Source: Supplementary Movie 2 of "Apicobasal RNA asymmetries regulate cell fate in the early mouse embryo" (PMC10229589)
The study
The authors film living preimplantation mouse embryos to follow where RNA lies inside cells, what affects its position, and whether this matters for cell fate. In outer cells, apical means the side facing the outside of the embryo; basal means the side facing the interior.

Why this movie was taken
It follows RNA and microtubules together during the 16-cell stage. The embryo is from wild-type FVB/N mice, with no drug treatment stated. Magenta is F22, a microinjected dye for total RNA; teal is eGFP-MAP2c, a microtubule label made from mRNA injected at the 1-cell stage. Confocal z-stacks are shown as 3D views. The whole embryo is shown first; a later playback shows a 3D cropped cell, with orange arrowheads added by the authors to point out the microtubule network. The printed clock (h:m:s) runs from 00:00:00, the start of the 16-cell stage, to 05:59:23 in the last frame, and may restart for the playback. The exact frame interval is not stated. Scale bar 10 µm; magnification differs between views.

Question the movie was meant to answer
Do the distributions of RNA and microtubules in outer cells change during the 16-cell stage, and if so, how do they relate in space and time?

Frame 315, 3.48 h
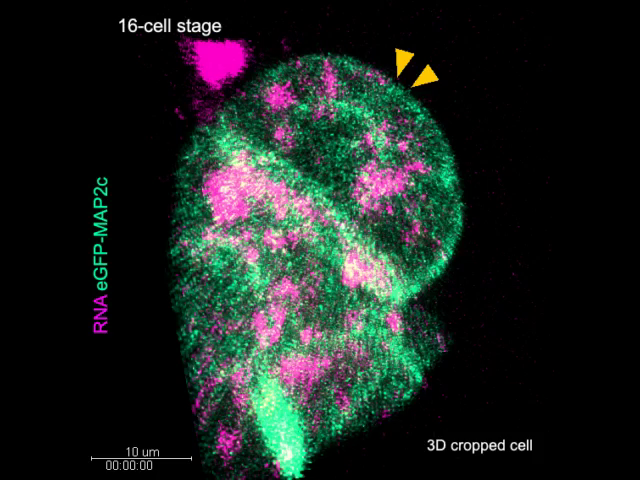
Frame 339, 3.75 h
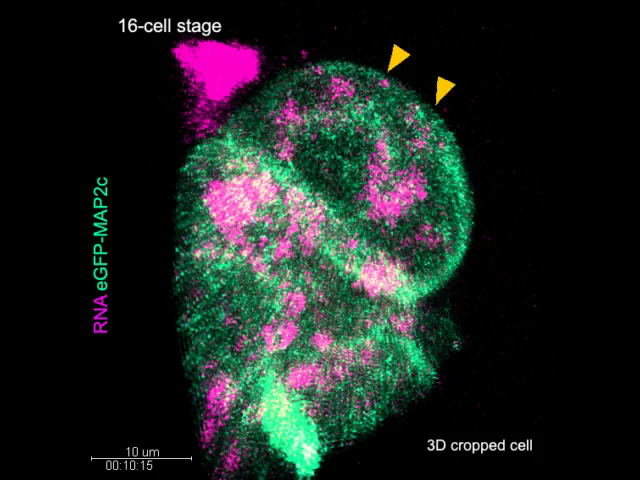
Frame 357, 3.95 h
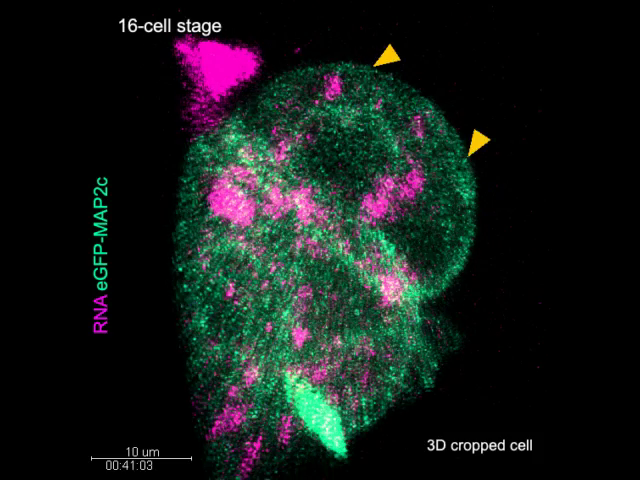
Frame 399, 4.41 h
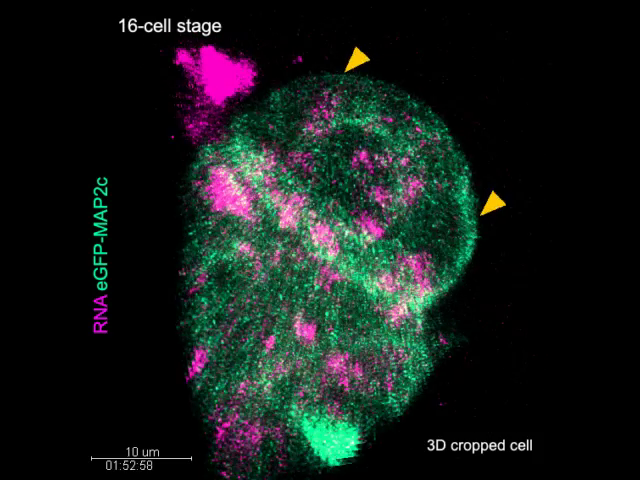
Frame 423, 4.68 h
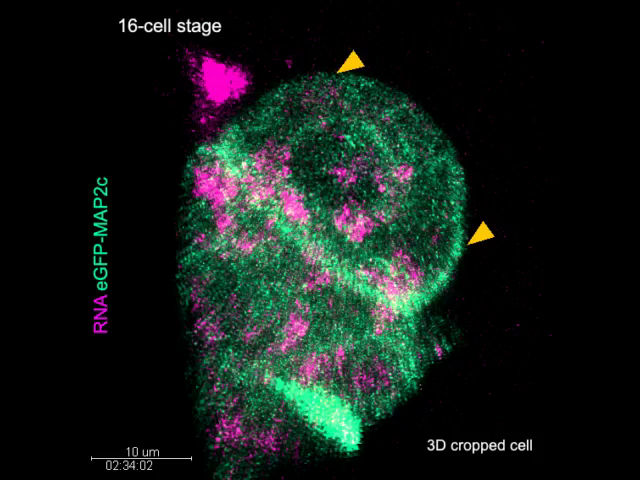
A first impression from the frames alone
RNA becomes basal while the microtubule signal is near its faintest. Seen: apical RNA clears within about the first hour, and the basal-to-apical ratio noted rises to nearly 4 by 1:02-1:12, when MAP2c is at its low point. The basal MAP2c band strengthens only later. Both protruding cells show this order. Inference: bulk growth of basal microtubules does not start the bias. Sparse tracks, pre-existing anchors, inheritance through division, or crowding of organelles by the expanding nucleus could.

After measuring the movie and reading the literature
RNA shifts inward early; microtubule dip is embryo-wide
In 2 of 2 outer cells measured in one mouse embryo, RNA became relatively concentrated toward the interior within about an hour while inner-side microtubule signal, corrected for a dimming of the whole embryo, stayed roughly level, but which change comes first and what causes it are unresolved.

First, the limits. This movie has no inert cytoplasmic dye, nuclear label or stack to segment, so it cannot test why RNA moves. My attempt to measure the nucleus failed, and I ran no formal lag statistics. Early timing did not repeat in the one other movie I measured: Movie 1's cell clears its apical RNA at 3-4 h.

What is seen, in 2 of 2 protruding outer cells of one embryo, is an early relative shift of RNA away from the outer side. In the cropped cell the basal-to-apical ratio goes from 1.9 to 3.8 by 1.03 h, confirming the reader's number. RNA is already basal-biased in the first frame, and both zones dim; the apical one loses proportionally more. Fading alone would move the ratio only from 2.09 to 2.25. The bottom cell behaves alike, but its apical signal is nearly black and display could explain part of its rise (6.4 to 8.8 of 12.5).

The microtubule low point is not a state of the basal network. Neighbours, the whole embryo and the bright bridge pixels dim together. Bleaching, gain, focus or real change are all possible.

Once this is corrected, the reader's inference survives in a narrower form. Basal MAP2c relative to the neighbouring region is 1.24 at the start, 1.07 at 0.34 h and 1.17-1.30 around 1 h, rising to about 1.4-1.85 only after 3.25 h; the bottom cell goes 1.18 to 1.28, then 1.75. So no bulk basal increase was needed for the early shift in these cells. But the MAP2c basal-to-apical ratio also rises in that hour, chiefly by apical loss, and order is unresolved: about simultaneous in 1 of 2 cells, RNA slightly ahead in the other. A basal band is visible in the first cropped frame, yet enrichment is only 1.09 in the bottom cell.

The paper shows this same embryo in Fig. 2b, with RNA mostly at or below the ring border by 30 min, describes both changes as simultaneous, and reports that early nocodazole blocks movement. That favours an existing microtubule network as the route, but does not come from this movie. It places basal enrichment at about 6 h in six embryos.

One residue: after about 3.4 h the RNA bias declines in both cells while basal MAP2c stays high. The paper reports maintenance and Movie 1 maintains it, so I rate this low.

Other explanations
1. Pre-existing or sparse tracks: for, a basal MAP2c band at t=0, flat normalised basal MAP2c during the shift, early nocodazole blocking; against, initial basal enrichment only 1.09 in 1 of 2 cells. Tracks were not resolved. Overlaps the best account, ~50%.
2. Microtubule reorganisation at the same time (apical loss changes the ratio): for, MAP2c basal/apical rises in the first hour in 2 of 2 cells; against, in the bottom cell RNA is somewhat ahead. ~30%.
3. Inheritance through division: for, RNA 1.9-fold basal in the first crop frame and basolateral at 0 min in Fig. 2b; against, the ratio then doubles. Contributes ~40%, sole cause ~10%.
4. Crowding by the nucleus: untested (nuclear segmentation latched on the cell edge). ~15%.
5. Display clipping: small in the crop (2.09 to 2.25); larger in the bottom cell (6.4 to 8.8 of 12.5). Main cause ~10% in the crop, ~20% in the bottom cell.
6. Projection overlap or tilt: not excludable without the stack; ~15%.

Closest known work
PMC10229589 (source, opened): nearest. Same embryo and basal RNA shift, called simultaneous with network expansion and microtubule dependent. What is left: in 2 cells the early shift occurs with little net normalised basal MAP2c gain; not stated there.
PMC4111899 (opened in passages): 8-cell nuclei move basally, microtubule- and kinesin-dependent; dynein inhibition did not block it and more nuclei moved. Same axis and logic, different cargo and stage, no RNA.
PMC2954319 (search listing only): maternal and zygotic Cdx2 mRNA; not read.
The source's reference 9 on actin rings and microtubules was not returned by search; not read.

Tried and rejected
My first draft said the early MAP2c ratio rise refutes the reader; withdrawn, because normalised basal MAP2c is nearly flat in that hour and the ratio rise is mainly apical loss. It also said basal enrichment exists from the start in general; true clearly in 1 of 2 cells. Other failures: circle fit to the outline (radius 140-171 px); automatic nuclear area; first centroid measure mostly NaN because of masked arrowheads. Movie 1 outlines come from contact-sheet panels and its first two points overlap a neighbour, so only the trend from 0.55 h is used; those two excluded ratios were 3.0 and 2.9. Movie 3 opened, not analysed. Other literature searches gave mostly unrelated papers.

